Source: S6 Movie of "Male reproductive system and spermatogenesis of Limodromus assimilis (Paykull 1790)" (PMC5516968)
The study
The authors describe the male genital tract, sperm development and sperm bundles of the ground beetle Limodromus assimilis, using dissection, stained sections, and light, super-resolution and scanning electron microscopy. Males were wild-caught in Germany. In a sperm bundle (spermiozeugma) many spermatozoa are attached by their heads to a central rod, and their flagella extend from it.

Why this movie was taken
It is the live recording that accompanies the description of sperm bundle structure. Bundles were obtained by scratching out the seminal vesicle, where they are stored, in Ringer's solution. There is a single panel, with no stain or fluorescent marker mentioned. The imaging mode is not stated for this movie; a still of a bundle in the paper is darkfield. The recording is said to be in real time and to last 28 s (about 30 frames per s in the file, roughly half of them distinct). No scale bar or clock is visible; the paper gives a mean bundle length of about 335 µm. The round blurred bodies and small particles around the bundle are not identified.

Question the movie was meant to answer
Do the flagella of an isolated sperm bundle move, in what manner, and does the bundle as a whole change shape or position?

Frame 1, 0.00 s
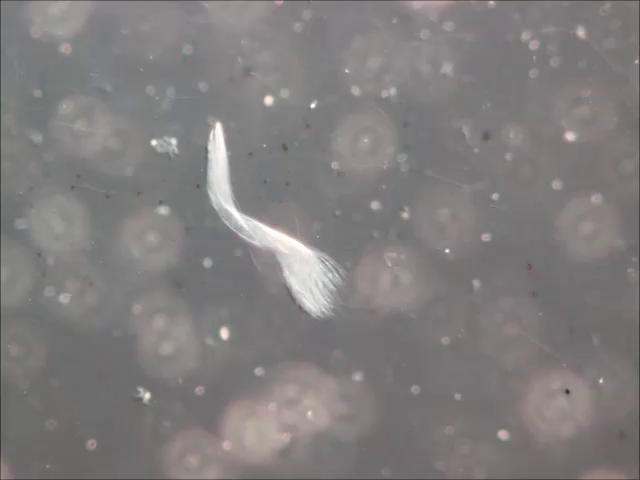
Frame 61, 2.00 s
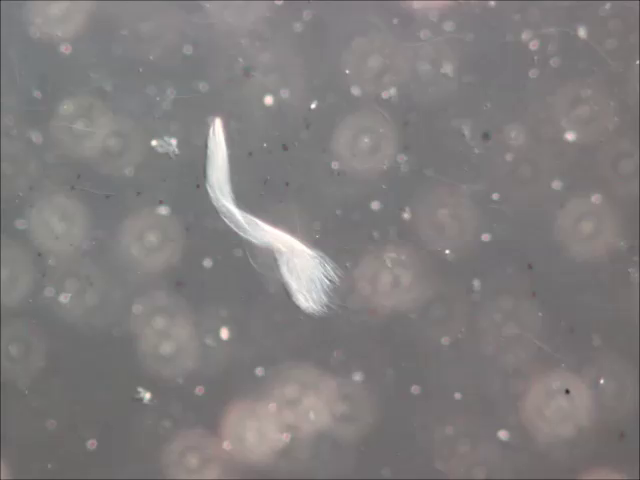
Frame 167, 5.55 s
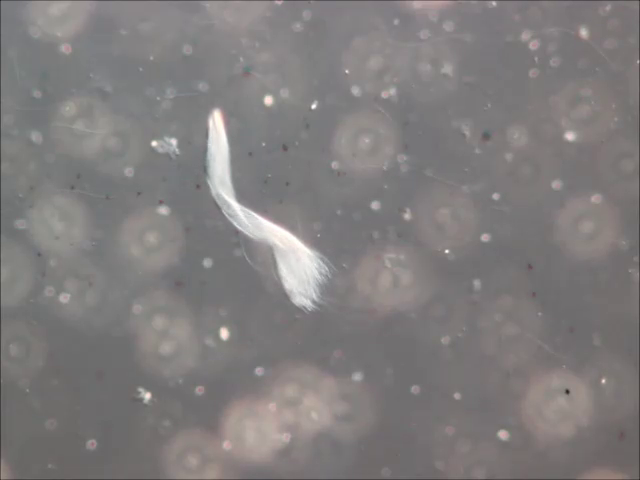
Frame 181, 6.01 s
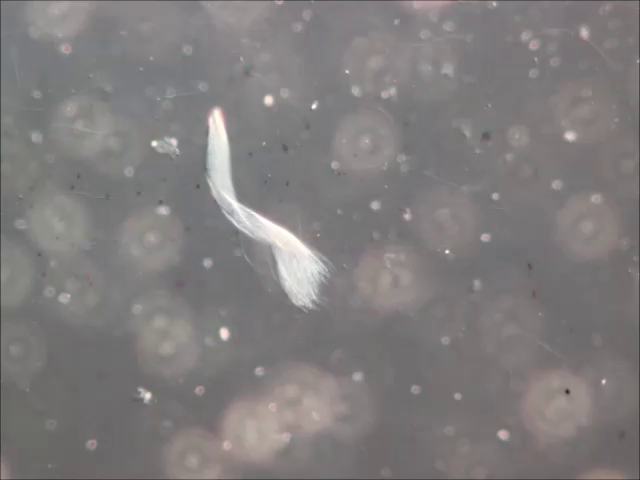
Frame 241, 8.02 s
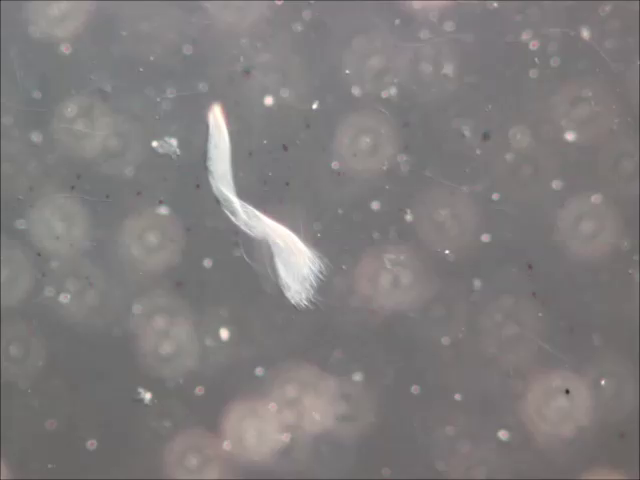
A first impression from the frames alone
The bends never visibly run backward through the fluid, so the large S-shape is probably cargo and not the thrust-producing wave. Seen in frames: from 0 to about 14 s the first bend moves forward in the fluid at roughly two-thirds of the tip's advance, and the second moves forward a little or hardly at all. By 28 s the first bend is nearly stationary while the sheaf slides through it. Established: for a smooth slender swimmer driven by a planar or helical wave in viscous fluid, the wave must run backward along the body faster than the body advances, so its crests move backward through the fluid. Here the curvature passes backward along the body more slowly than the team swims. Inference: a slow collective wave or screw-like turning of the visible helix, which my notes kept as possible propulsion, is unlikely to be the main motor. Small flagellar bends at the surface would then push the whole sheaf and carry its posture along, more like a ciliated body than one giant flagellum. The late, nearly stationary bends are also compatible with sliding along a guided path.

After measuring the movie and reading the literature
Sperm bundle's big bends barely push it
In the one beetle sperm bundle filmed, the large slow S-bends can account for at most about a tenth of its head-first swimming speed in a simple flat drag model, so something else, perhaps faster beating of the many tails, must do most of the pushing.

Not tested, and first: this is one bundle seen in two dimensions, at about 15 distinct frames per second. Depth, roll and true beat frequency are unknown, so what drives the bundle is inferred.

A ground-beetle sperm bundle carries many sperm on a central rod. Here it swims tip first while holding a large S-shape. The first reader noted that the bends never visibly ran backward and concluded that the S is carried, not driving.

The swimming is real. Background patches move 1.5 px or less while tip and tail move 60 and 64 px, at about 2.2 px/s for the tail. With the paper's mean length this is about 3 um/s, matching the authors' ~200 um/min.

'Never' is wrong. The first older bend moves forward in two of four 7 s windows, stands still in one, and goes backward in the last at 0.3-1.1 px/s, in all twelve tracking variants. The last window follows a focus change and apparent lengthening, so it is the weaker half. The second bend goes forward throughout but is less trustworthy.

The larger point survives a better test. Standard planar drag theory, applied to the measured shape changes, gives at most 0.10 of the observed forward speed and 0.20 of the slip along the body, in four of four windows and twelve of twelve variants. A simulated wave-driven swimmer put through the same steps came back at 0.85-0.88 of its true speed, so the method would have found such a motor. The predicted share does rise late, so the bends may help a little. A slow whole-body screw would need more turning than the bend shift suggests, but roll was not measured.

What pushes instead? Body-frame kymographs contain ripples with best tailward speeds of 20-36 px/s, about ten times the swimming speed, stronger tailward than headward on fifteen of fifteen overlapping whole-record lines. But only about fifty of seventy-five short blocks agree, headward ripples are nearly as strong in places, and ripple power falls after the focus change while speed does not. Flagellar thrust is plausible, not shown.

The authors already attribute swimming to cilium-like flagellar movement with a spiral motion. Fig 4 and Fig 5 hold stills only. Chicken sperm threads dragged by beating members are a related case. New is the estimate that the visible slow bending contributes little in this bundle. None of the five other movies shows a living bundle. Fast three-dimensional recordings of many bundles would decide it.

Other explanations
Slow planar S-wave as main motor: ~5%. Against: at most 0.10 of forward speed predicted, control passes; bend A forward or still in 3 of 4 windows. For: backward in the last window.

Slow screw-like roll of the whole helix: ~10%. If the 65-71 px bend shift is roll, it is ~0.3 turn in 28 s; force-free helices at 20-40 degrees reach only 0.06-0.29 of wave speed, so ~1.4 turns would be needed at ratio 0.2. Roll was not measured in depth, so this is not excluded.

Gliding on a wall or along a guided path, driven by flagella: ~15%. For: bend A nearly stationary in 14-21 s. Against: centrelines shift sideways by ~20 px and pivot, not retracing one path. It concerns where the force is applied and overlaps with the preferred reading.

Flow confined to the bundle's depth: ~5%. Particles move 1.5 px or less, but some may be stuck to glass.

Tilt or focus falsifying bend motion: ~10%. Apparent length varies 235-256 px, a ~23 degree tilt if the longest view is flat. Forward bend motion precedes the 14 s focus change; the late backward motion follows it and is therefore the less secure half.

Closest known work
Nearest: PMC5516968 (source, opened in passages): same bundle and movie; already names cilium-like flagellar movement as the cause of a spiral movement and swimming. New here: the bends' own motion against the background, and an estimate that the visible slow bending supplies at most ~0.1 of forward speed.

PMC9338266 (opened, passages): chicken thread-like bundles in which free oscillating sperm drag the rest 'in a spiral-like movement' and others act 'like paddles'. Same: large shape carried by local beating. Differs: species, head-free layout, no test of the large shape's thrust in those passages.

PMC11257277 (opened, passages): algal sperm packets swim by metachronal flagella; no long bent sheaf.
PMC13031697 (opened, passages): bull sperm bundles, synchronised flagella.
PMC3316625 (opened): diving-beetle pairs, viability only. PMC11594339 (opened, passages): Carabus bundle ultrastructure; only cites faster large bundles.
PMC4123693, PMC5908526: abstracts only. Older work on carabid, bryozoan and annelid sperm teams was not reachable, so absence in print is not shown.

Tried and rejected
'Bends never go backward': rejected, backward in 1 of 4 windows, 12 of 12 variants. Drift of the field: rejected. Kymograph with a centreline held for three frames: replaced by an interpolated one to avoid false ripples. Cross-correlation of ripples: 0-3 px over one or two frames, not decisive; no beat frequency claimed. Fixed-box flicker as evidence of beating: mixed. Tail box exceeds the particle in 2 of 4 windows (2.49 v 0.60, 1.79 v 0.63) but is lower in one (0.87 v 1.31) and equal in the last (0.61 v 0.59); tip box exceeds it in 3 of 4; focus and bundle movement confound it. Large frame jumps, mostly 30 or 60 kept frames apart, look like video keyframes.

